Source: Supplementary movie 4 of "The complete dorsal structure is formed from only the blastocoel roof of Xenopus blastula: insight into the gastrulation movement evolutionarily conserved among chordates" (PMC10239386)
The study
The authors cut defined regions away from, or out of, early embryos of the frog Xenopus laevis and follow what the remaining or isolated tissue does, to test a model of where the tissues for the body axis lie before and during gastrulation.

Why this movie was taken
The blastocoel roof (the tissue over the cavity of the blastula) was cut out at stage 8 with fine forceps and cultured alone in 1x Barth's solution. One explant is filmed in a single panel, in ordinary colour, against a blue background. No treatment beyond the excision and no fluorescent marker is described; the colours are those of the tissue itself. Frame interval, total duration, final stage and scale are not stated, and no clock or scale bar is visible in the frames supplied.

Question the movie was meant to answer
What does an isolated blastocoel roof do over time in culture, and how do its shape and surface change, if at all?

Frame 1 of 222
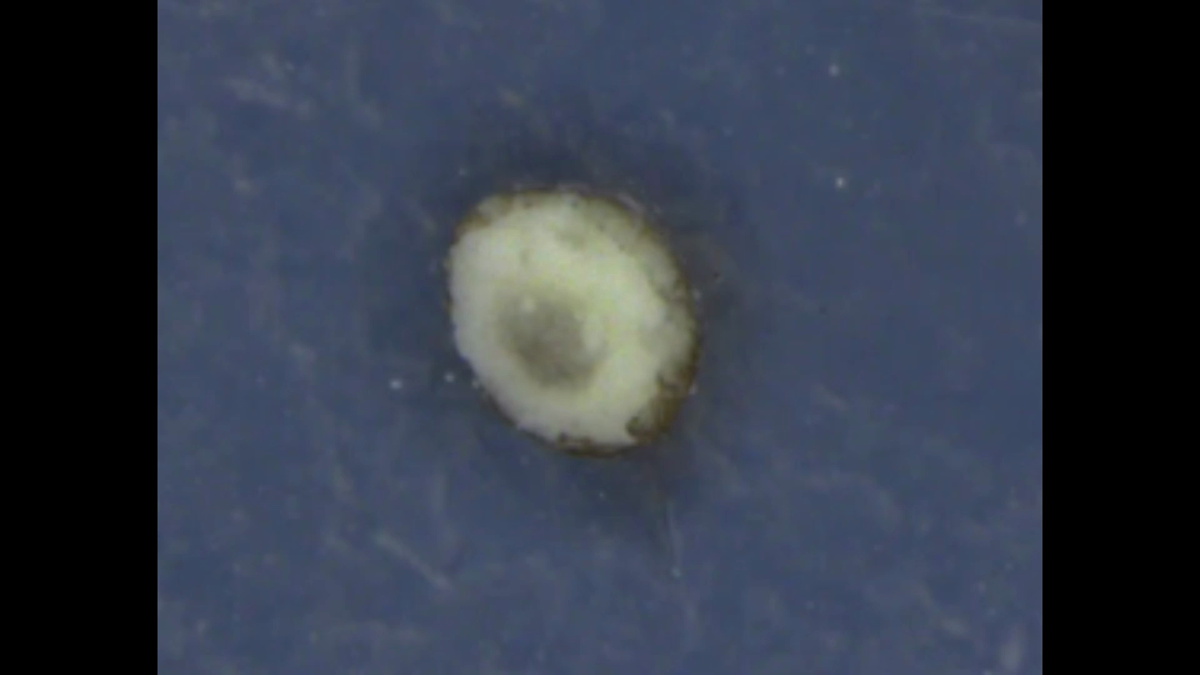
The explant is the roof of the blastocoel, lifted off a stage 8 *Xenopus* blastula. Known work gives it two parts: a superficial epithelium, whose cells are sealed by tight junctions and carry maternal pigment under their outer surface, and beneath it looser, paler, yolk-laden deep cells that normally face the cavity. In the intact embryo these layers thin and spread by epiboly, and most of the roof becomes epidermis and neural tissue. Signals from the vegetal half induce mesoderm near its margin, but the roof is not uniform even before that: in other work its dorsal sector expresses Chordin and Noggin by the blastula stage, includes organizer precursors, and can form neural tissue when isolated, whereas ventral ectoderm forms epidermis (PMC406387). Isolation therefore asks what the tissue can do alone. Uninduced animal caps typically round up into epidermis-like balls, whereas caps containing induced dorsal tissue elongate by convergent extension. How much dorsal or marginal tissue this cut included cannot be seen.

At this moment the explant is still open, with its inner face toward us: pale deep cells fill the exposed surface, while pigmented epithelium shows only as a patchy rim, broadest along part of one side. The thick margin surrounds a darker central hollow, probably the concave, thinner middle of the roof, with pigmented epithelium showing through or shadow adding to it. The cupped form suggests the edges have begun curling inward, although it may partly retain the roof's original dome. No elongation axis is evident.

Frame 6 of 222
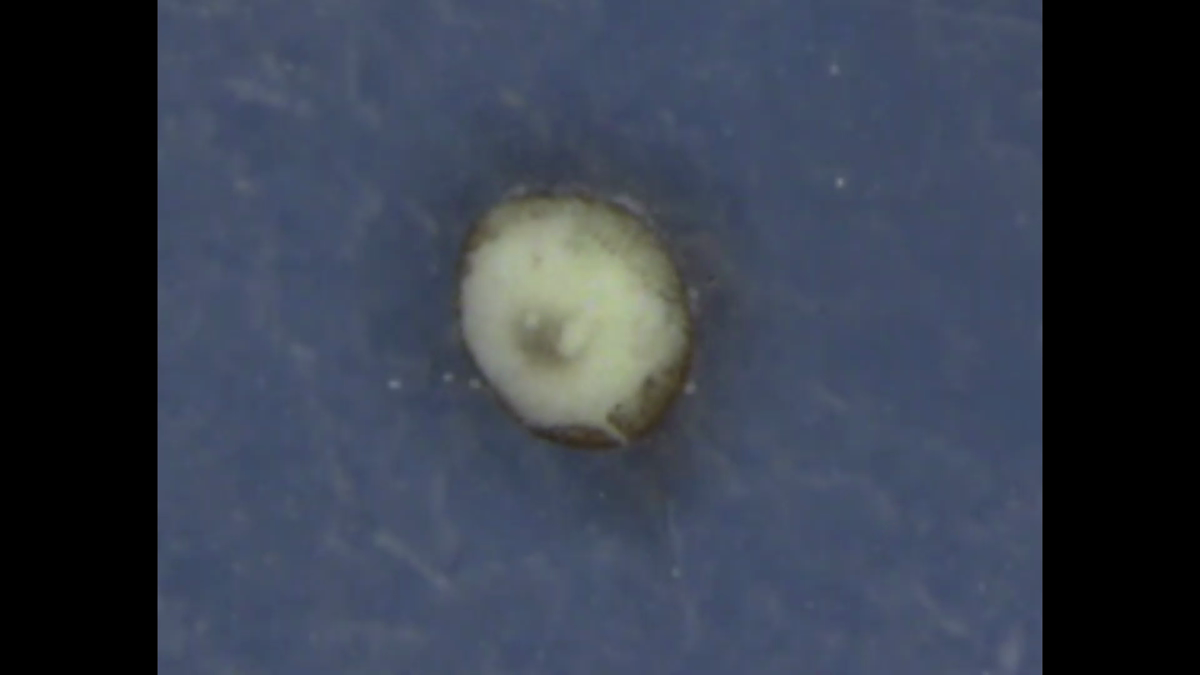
The explant is closing its cavity and starting to round up, with the epithelium gaining ground on the exposed deep cells. The central hollow shrinks progressively to about three-quarters of its former width, or roughly half its area, as pale deep cells close in around it, while the whole piece becomes slightly smaller and smoother in outline. This supports the earlier reading that the cup is actively curling inward rather than just keeping the roof's dome.

Pigmented epithelium now forms a more continuous rim, having advanced inward along much of the margin. Its front is uneven, and a pale notch persists between two pigmented stretches. In other animal caps, actomyosin contraction at the cut edge and cohesion among deep cells drive such closure, and the epithelium spreads to enclose the deep cells. The same forces probably act here, but edge curling and epithelial spreading cannot be separated in this view. The shape is becoming rounder, with no sign of elongation.

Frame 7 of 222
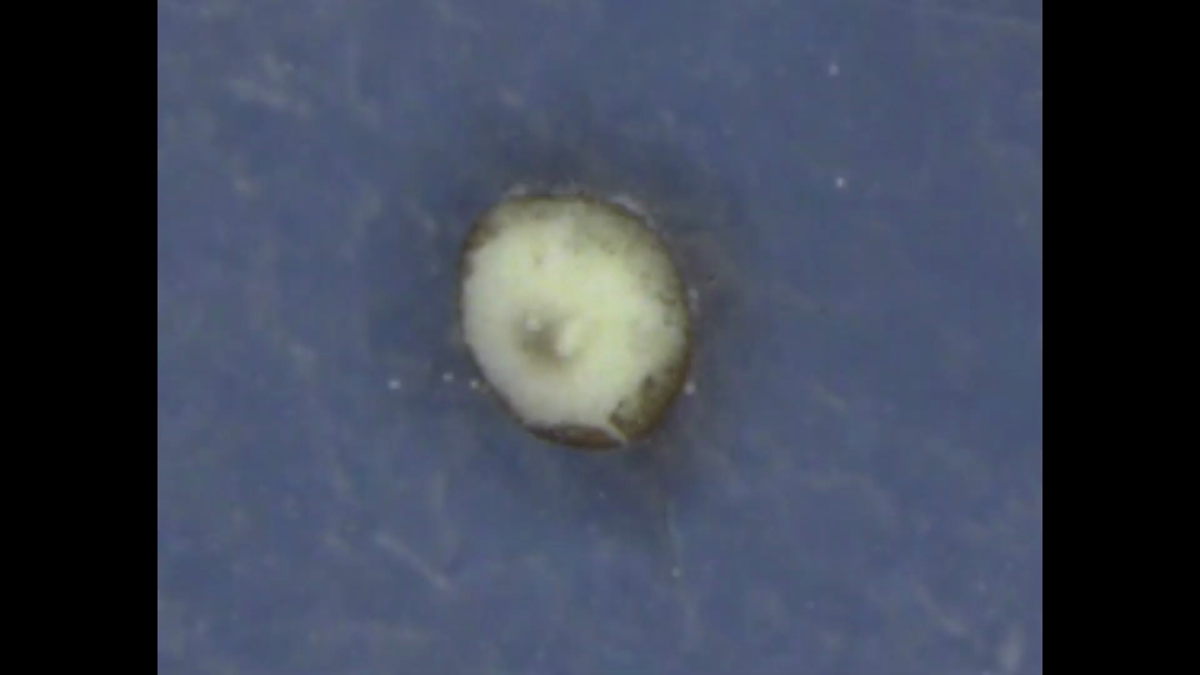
The explant keeps closing its hollow at the gradual pace already seen, and otherwise holds its form over this single frame step. Measured against the tissue around it, so that the brighter lighting drops out, the hollow narrows by about a tenth in area without becoming shallower, as expected if deep cells go on creeping in from its sides. The rim of pigmented epithelium keeps its uneven front, and the pale notch still separates the same two pigmented stretches.

Closure is therefore gradual on this timescale, with no sudden snap of the cut edge. Two pale knobs keep their places at the border of the hollow; they are probably deep cells or small clusters bulging into the remaining cavity, held by adhesion to their neighbours rather than shed. The persistent notch suggests that the epithelium has not yet joined into one continuous margin there, perhaps because of a fold or a nick in the cut edge.

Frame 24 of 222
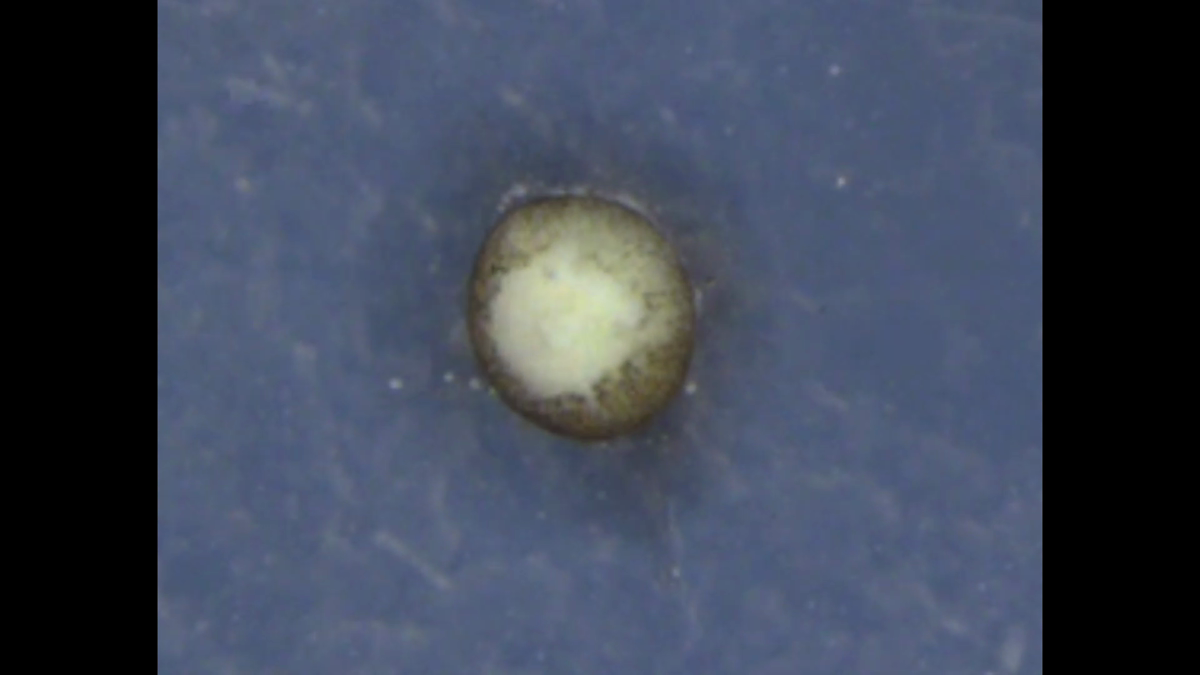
The explant has sealed its cavity, and the pigmented epithelium is now enclosing the deep cells. The hollow closes first: deep cells meet across it, and the pale knobs blend into the surface, suggesting that cohesion among deep cells eliminated the remaining free space. The epithelium advances throughout and continues after the hollow has gone, reducing the exposed deep-cell patch to roughly half its former area.

Because pigment moves in from all sides, including the margin that had almost no visible rim, this is enclosure rather than the explant simply turning over. The outline becomes rounder but hardly smaller, so overall shrinkage cannot account for the lost pale area. Epithelial spreading, inward rolling of the edge, or both probably do, perhaps aided by contraction at the front. The notch narrows and then disappears as its two flanks join, so it was a temporary gap in the margin. The speckled front suggests that cells advance unevenly. No elongation is apparent.

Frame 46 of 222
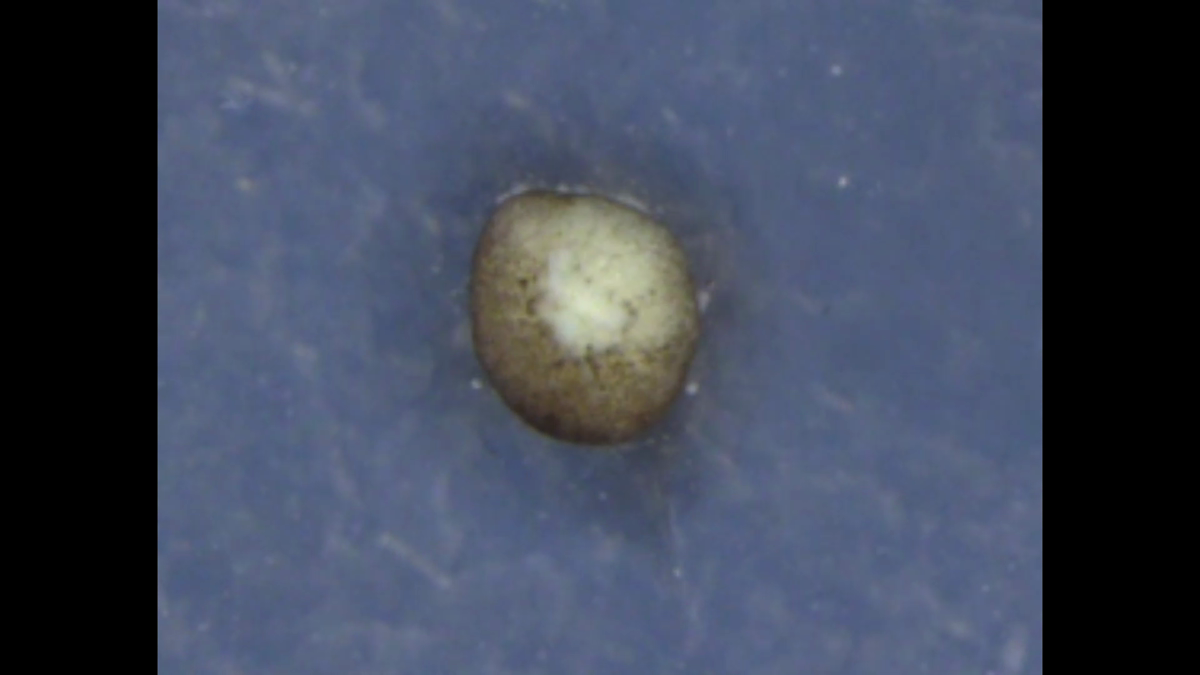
The epithelium has now enclosed most of the explant, leaving a bare patch of deep cells about half its former area. Closure is progressive but lopsided: the heavily pigmented side advances farthest, while the opposite front moves little. A slight roll of the explant could exaggerate this imbalance, but surface flecks converge on the patch from several sides, so rolling alone cannot explain the smaller patch.

Dark flecks and short streaks, some pointing toward the patch, gather along the front. They may be edge cells whose pigmented apical surfaces are contracting, as in other healing embryonic epithelia, though uneven pigment or small folds could look similar. The faintly speckled, paler sector beside the patch is probably epithelium with sparse pigment, so the patch's border there is less certain. Some could also be deep cells turning epithelial in place, as exposed *Xenopus* deep ectoderm does in aggregates (PMC6994656).

The explant keeps nearly the same size, but its outline becomes slightly angular, flattening along the paler side. This is too small to count as convergent extension, but it interrupts the rounding seen earlier.

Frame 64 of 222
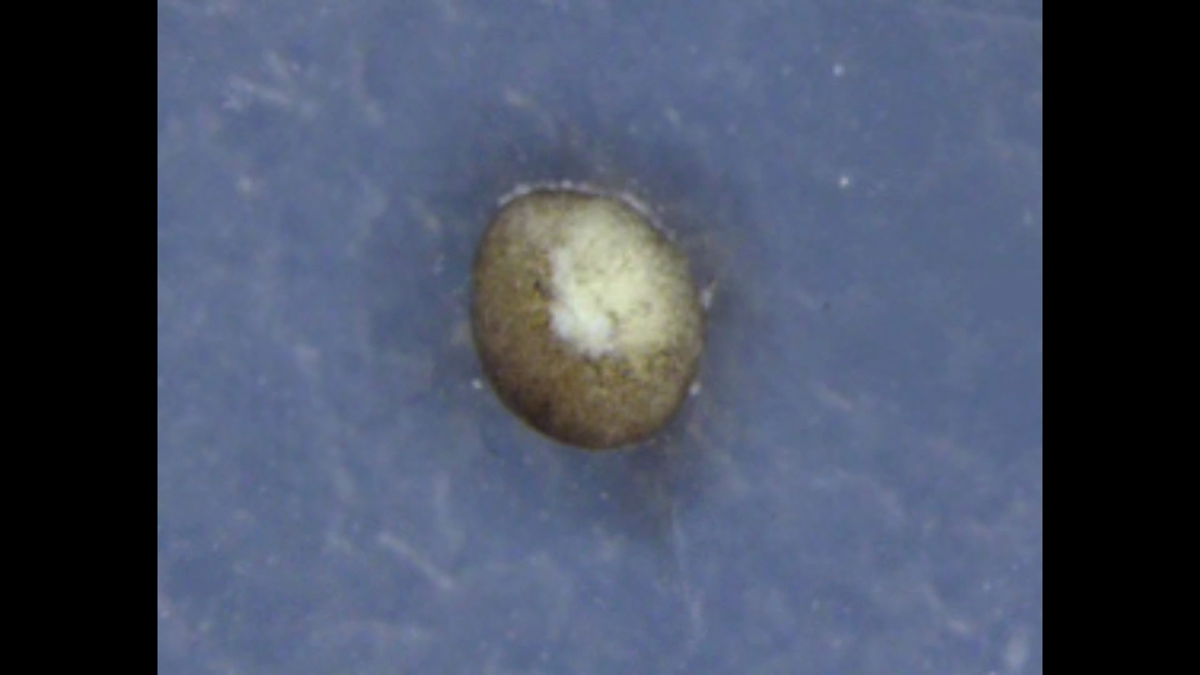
The epithelium keeps enclosing the deep cells, and the sparsely pigmented side now contributes as much to the advance as the heavily pigmented one. Its speckled sheet moves over the brighter deep cells, narrowing the bare patch to an irregular strip, though the border between the two is hard to place because both are pale. One stretch of the heavily pigmented front advances by a similar amount while the next stretch along it stays still, so the earlier imbalance evens out. This supports reading the pale sector as epithelium with little pigment.

Dark flecks on the two sides move toward each other, each by about a twentieth of the explant's diameter, so the gap is really closing; a roll would carry them the same way. Those flecks persist as they move, which suggests they are pigment held in particular cells. Apical contraction of edge cells remains possible, but spreading of the sheet could carry them inward as well.

The explant keeps its slightly oval form, flattened along two opposite flanks. Its shape and size hardly change, so there is no evidence of convergent extension.

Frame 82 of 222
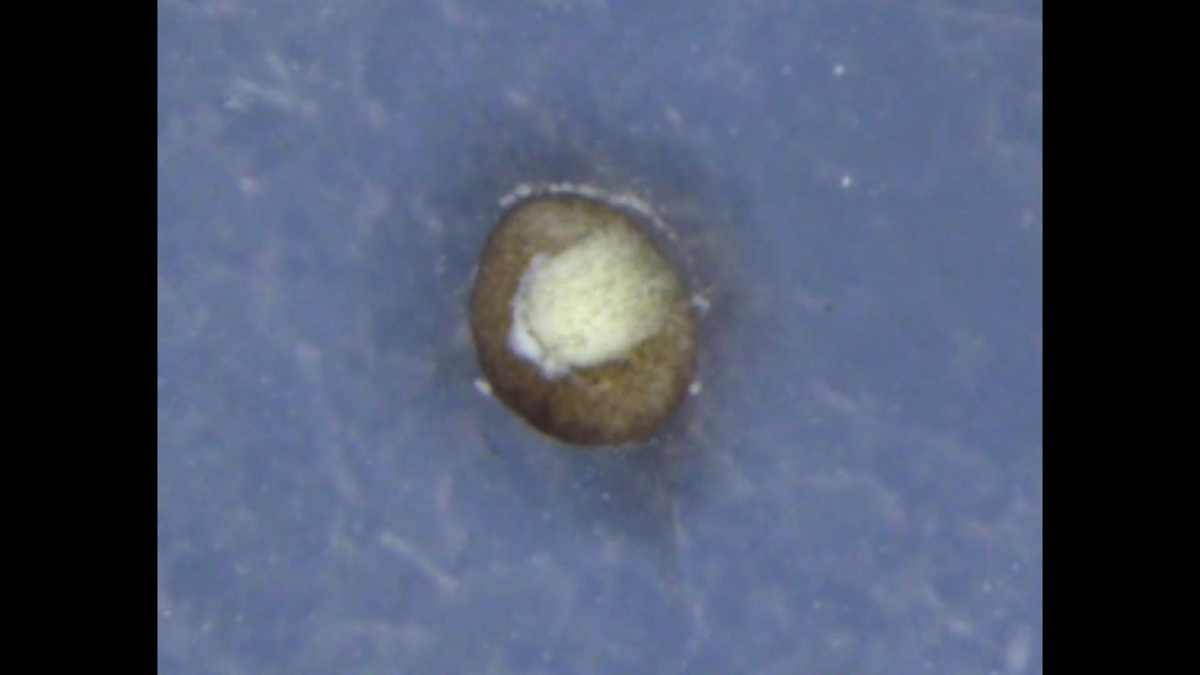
The sparsely pigmented sector shifts across the explant as a coherent sheet toward the heavily pigmented flank, speeding up in the second half of the interval. Its flecked surface covers most of the remaining bare deep cells, leaving a thin bright crescent along its leading edge. The heavily pigmented front now gives ground, so closure is no longer two-sided as in the last interval.

The pale border passes a dark fleck on that flank, which barely moves before disappearing, while dark pigment on another flank stays nearly fixed. A simple roll of the whole explant therefore fits poorly, though partial rotation remains possible. The pale tissue may be bulging over its neighbour, or the pigmented epithelium may be folding beneath it.

Behind the pale sector, pigmented epithelium comes into view, probably drawn along by the attached sheet. The sector's sharper borders suggest a raised, cohesive mass, possibly of marginal origin, though its fate cannot be told. The explant stays compact, without elongation.

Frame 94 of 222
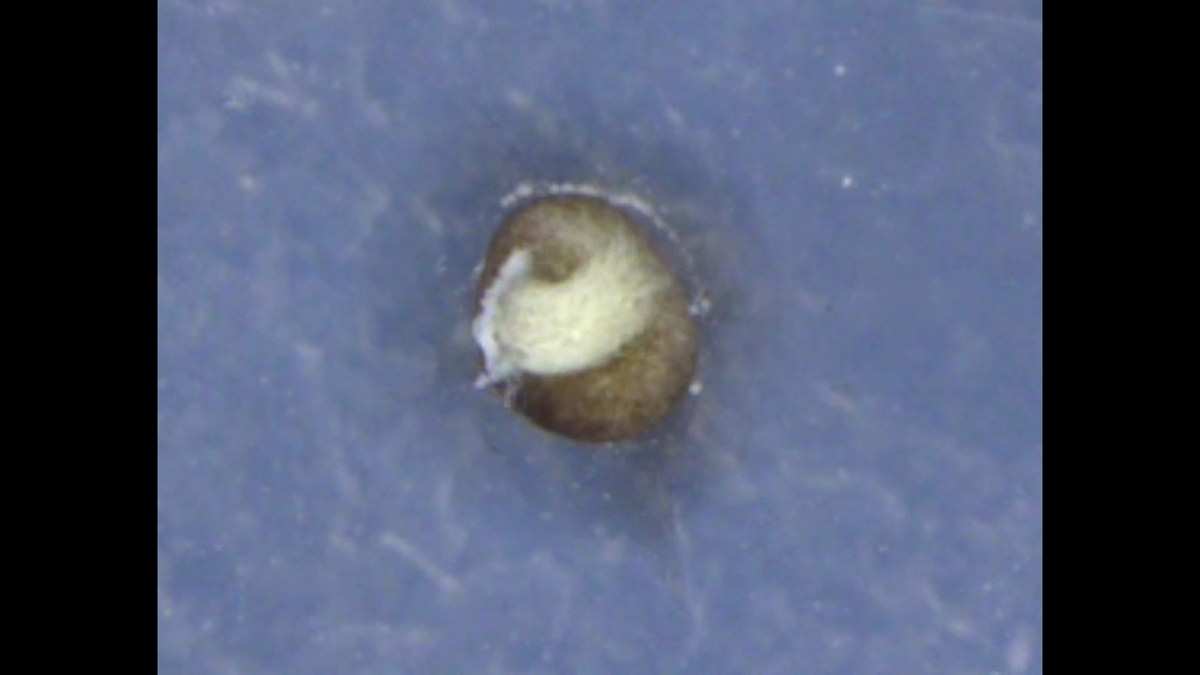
The pale sector keeps driving toward the flank, stretching into a band as its leading end advances and its trailing end stays nearly in place. Rigid rolling would foreshorten the sector near the edge, so its sustained length argues for real deformation. Its flecks form streaks along the direction of travel, suggesting that its cells or surface are being drawn out that way. This could be an early, local convergent extension by induced marginal tissue, but passive stretching or bulging is equally possible, and the explant as a whole remains compact.

Beside the band, a pigmented hollow appears midway and deepens, narrowing the pale tissue there. The epithelium is probably buckling inward between the moving band and its slower neighbours, though shading may exaggerate the depth.

The bright crescent is carried to the explant's edge, becoming ragged, with pale and dark fragments trailing from it. I earlier called it bare deep cells; it probably also includes loosened or dying cells being pushed aside.

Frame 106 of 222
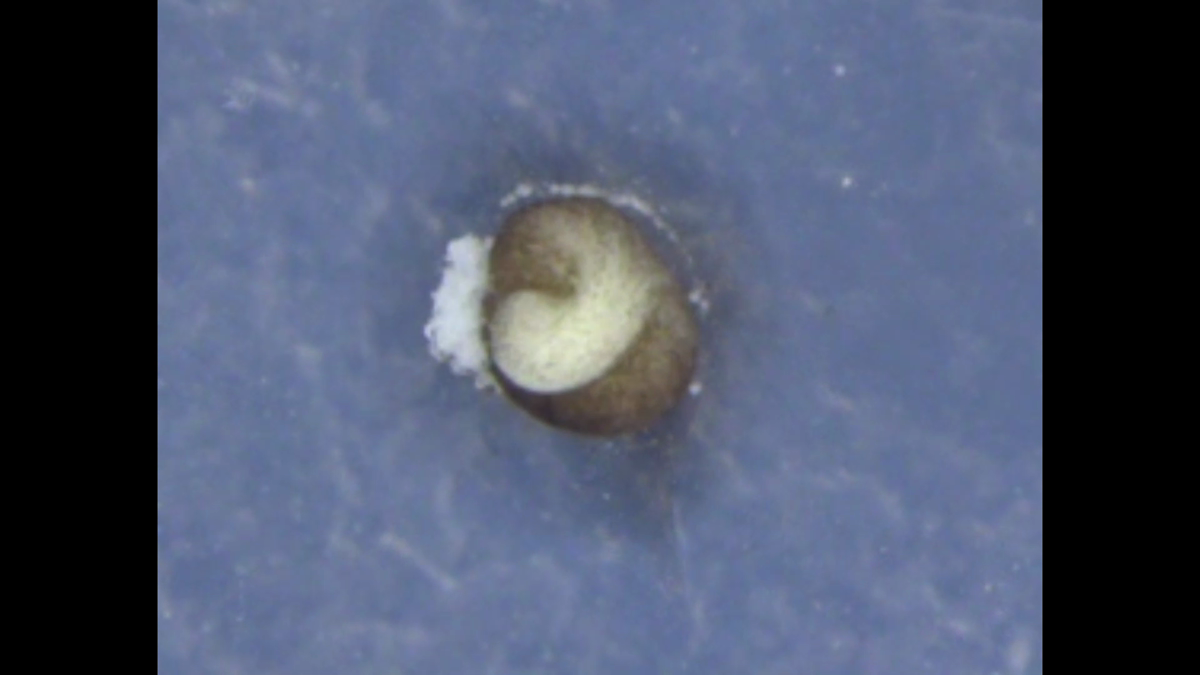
The explant sheds the bright crescent as a ragged, chalky mass while the living tissue beneath stays smooth and cohesive. The crescent clings to the flank through most of the interval, then abruptly swings away and comes to rest alongside. It looks broader once released, so part of it was probably seen edge-on or tucked into the groove. It is probably mostly dead or dying cells that lost adhesion, with continued tissue movement helping to pry them loose. This revises my earlier account: part of the bare patch was probably expelled rather than enclosed by epithelium.

More gradually, the pale band's leading end rounds up and advances along the flank over pigmented tissue, while its trailing end stays nearly fixed. The band thus bends into a hook around the pigmented hollow. This differential movement supports internal deformation over rigid rolling, but bulging or folding explains it as well as convergent extension. The explant itself remains compact, with no overall elongation.

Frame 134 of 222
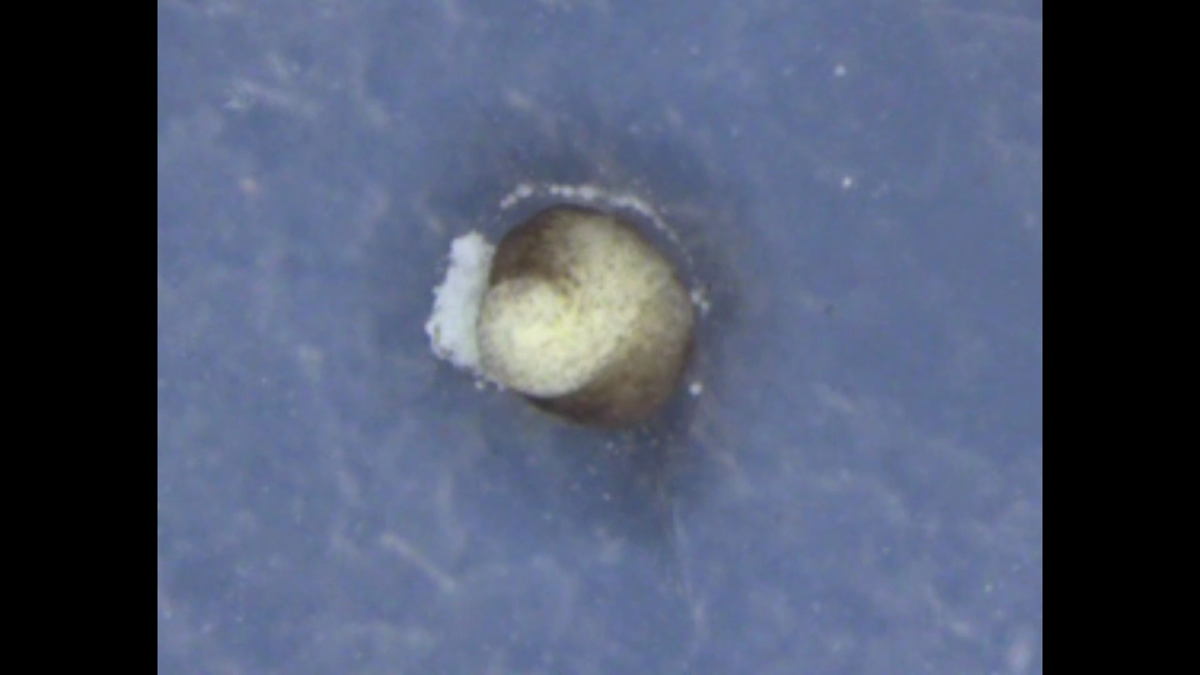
The pale sector keeps extending at first and then begins to be carried back as a broad, lobed mass. Its rounded leading end pushes a little farther over the pigmented flank until about mid-interval, with the sector lengthening at constant width. It then reverses and eases steadily away from that flank while bulging against the shed chalky mass, which stays nearly in place. Overall the visible pale area grows by nearly a third, about 15% in length and less in width, and the pigmented hollow loses its curved inner end and shortens to a corner, so the hook fills in.

The first half therefore remains compatible with local convergent extension, as well as with bulging or spreading of a cohesive sheet. In the second half most visible flecks drift the same way, so a slow roll of the explant probably explains much of the reversal and brings more pale epithelium into view. Dark flecks become more scattered and the border with the pigmented flank softens. Pigment beside the lobe darkens, which may reflect apical contraction or a steeper, shaded fold.

The explant becomes slightly more compact and rounder, drawing away from the arc of debris. Its tissues remain mechanically active, but produce no sustained elongation of the whole.

